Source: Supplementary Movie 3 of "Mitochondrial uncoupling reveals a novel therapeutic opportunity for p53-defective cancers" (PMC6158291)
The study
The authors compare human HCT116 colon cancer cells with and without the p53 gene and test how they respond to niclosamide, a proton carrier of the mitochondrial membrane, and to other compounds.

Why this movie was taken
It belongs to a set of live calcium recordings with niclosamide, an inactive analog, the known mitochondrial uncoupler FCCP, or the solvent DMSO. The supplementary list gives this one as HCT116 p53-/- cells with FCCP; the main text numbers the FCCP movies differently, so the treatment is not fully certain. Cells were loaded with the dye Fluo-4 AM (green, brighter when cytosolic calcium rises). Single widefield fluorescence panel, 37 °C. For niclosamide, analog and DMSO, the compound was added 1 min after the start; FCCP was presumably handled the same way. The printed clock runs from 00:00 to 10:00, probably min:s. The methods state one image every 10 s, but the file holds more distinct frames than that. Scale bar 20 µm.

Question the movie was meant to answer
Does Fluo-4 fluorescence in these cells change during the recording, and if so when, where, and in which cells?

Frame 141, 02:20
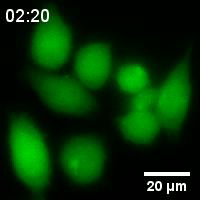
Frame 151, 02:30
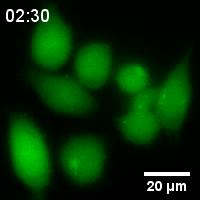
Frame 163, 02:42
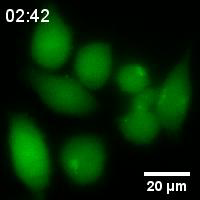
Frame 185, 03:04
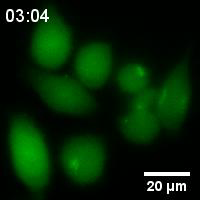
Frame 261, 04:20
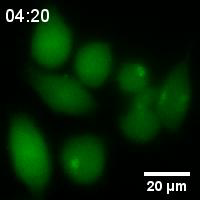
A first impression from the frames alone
Organelle-like Fluo-4 patches enlarge after the shared calcium transient and stay enlarged. Seen: the upper round cell has one small point at 00:00. From about 02:42 it has a larger, elongated patch in the same place, which lasts to 10:00. The bottom cell's diffuse spot likewise becomes brighter and more structured than in the first minute. The cytosol around both is then near or below its level just before 01:00, so unmasking by a dimming cytosol does not fully explain the gain. Established: Fluo-4 AM can enter organelles, its calcium binding weakens at acid pH, and protonophores can dissipate acidic-organelle pH as well as mitochondrial potential. Inference: dye in an acidic store may brighten as that store loses its acidity, or a non-mitochondrial compartment may have taken up calcium or dye. The first option would make the patch an accidental reporter of protonophore action outside mitochondria. A focus shift remains the main rival.

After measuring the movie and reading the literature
Dye spots stand out more after calcium burst
In one FCCP movie, spots at five places in four of about nine colon cancer cells stood out more after the calcium burst, but one of three spots tracked in the second FCCP movie did so only for a while, another there appeared before the drug, and a spot in a solvent control also grew, so the drug cannot be named as the cause.

What could not be tested comes first: no z-stack, organelle marker or pH control exists, and the one solvent-control spot available grew. So the cause is open.

The treatment is settled: the inset of Supplementary Fig. 5f is this field, labelled FCCP.

What is seen: in Movie 3, patch contrast rose after the burst at five sites in four of about nine cells; the first reader named two. In the bottom cell the patch stands 48.8 grey levels above surrounding cytosol after the burst against 25.8 before, at equal cytosolic brightness, so a dimming cytosol is not the explanation. The five gains build between about 90 and 180 s, then mostly hold.

'Enlarge' is less secure. The bottom patch becomes taller but narrower; its total light at 3-4 min is 15% above the first 20 s (39% above the dimmer 40-58 s), and 39% above the first 20 s at the end. In the upper cell the late peak only matches that at 00:00, which had faded before the drug; its centre moves 1-1.5 µm and a second blob lies beside the first. Compression blocks exaggerate the early 'diffuse' look.

Controls weaken a drug-specific reading. In the p53+/+ FCCP movie, one of three patches gained then reverted, one did not gain, and one appeared before FCCP. In p53+/+ DMSO the one tracked spot grew about threefold. The niclosamide, analog and p53-/- DMSO movies showed no comparable patches at the start, so they say little; their local change scores overlap those at the Movie 3 sites.

My best guess, at about even odds, is trapped dye made more visible as cells change shape and compartments move nearer focus. All five measured cells had smaller silhouettes. Against it, the upper cell gained most contrast yet shrank only about 2%, edge widths barely changed, and the bottom patch's total light kept rising. A real store calcium gain is the leading biological rival: lysosomal calcium rises after a cytosolic spike in HeLa (PMC10866540). The acidity reading is possible because protonophores neutralise acidic vesicles (PMC3486884), but a fast proton leak fits poorly with a gain that builds over minutes. Compartment brightness can also reflect dye load (PMC4196660).

The paper plots whole-cell traces and, in the passages and figures examined, mentions no patches. What remains new is small: lasting patch contrast in one FCCP movie. Z-stacks with Golgi and lysosome markers, FCCP against DMSO, plus bafilomycin, would decide.

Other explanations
1. True calcium (or dye) gain in a store during recovery, about 28%. For: matched-cytosol gain at 5 sites in 4 of about 9 cells, ramp as the cytosol falls, bottom integral up. PMC10866540: lysosomal calcium rises in about 72% of lysosomes after an ATP spike. Against: lasting gain in 0 of 3 patches in Movie 7, 1 of 1 DMSO spot grows. Untested: identity, lumen calcium.

2. De-acidification of an acidic store by FCCP (first reader's favourite), about 10%. For: niclosamide raises vesicle pH in cells, and CCCP and DNP do so in liposomes (PMC3486884). Against: a proton leak should be fast, while the bottom-cell gain builds over about 2 min and continues to 10 min; 1 of 3 Movie 7 patches does not gain and 1 reverts; DMSO spot grows. Niclosamide Movie 1 shows no patch appearing, a weak negative. Untested: pH.

3. Ordinary drug-independent patch movement and change, with no role for cell shape, about 5%. For: M8 and the pre-drug changes. Against: five sites change within the same 90-180 s.

4. Compression or display artefact alone, about 5%: blockiness is real but constant, and the bottom-cell gain is far above its noise.

5. Unmasking by falling cytosol alone, about 2%: contradicted at matched level at all five sites.

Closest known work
NEAREST, PMC10866540 (opened): after an ATP-evoked cytosolic spike in HeLa, lysosomal calcium rises in about 72% of lysosomes. Same: store gain after a spike. Different: dedicated pH/calcium probes, ATP, no uncoupler. Left as new: only that compact Fluo-4 patches in one FCCP movie hold higher contrast for about 7-8 min; store, calcium and cause unshown.

PMC3486884 (opened): niclosamide neutralises acidic endosomes; CCCP and DNP dequench FITC in acidic liposomes. Same: protonophores act outside mitochondria. Different: no Fluo-4; no FCCP in passages read.

PMC4196660 (opened): Fluo-4 accumulates in the Plasmodium digestive vacuole, so compartment brightness can report dye load. Different organism and transporter.

PMC6321814 (opened): review of Golgi, lysosome and vesicle calcium uptake.

PMC3857829 (opened): FCCP raises cytosolic calcium in Fluo-4 myocytes; passages read do not describe patches.

PMC9013436 (opened): protonophore review; no lysosome passage found.

PMC6582152, PMC6117097 (not opened): niclosamide neutralises acidic vesicles or endosomes.

No search hit reported Fluo-4 patches persisting after FCCP; titles and abstracts only.

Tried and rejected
Whole-mask high-pass percentile as a focus measure: dominated by burned-in text and scale bar, discarded. Difference-of-Gaussians scores: fire on cell edges and domes, overlap controls, used only to locate sites. Gaussian fits for the upper, neck and M7 patches: unstable volumes, so for integrated light only the bottom-cell fit is used, one cell. Edge-width focus test: too coarse to exclude a small axial shift. Onset-limb residuals: affected by saturation and geometry, used only for timing. Matched-level values for M7 rest on 2-7 frames and are not relied on.

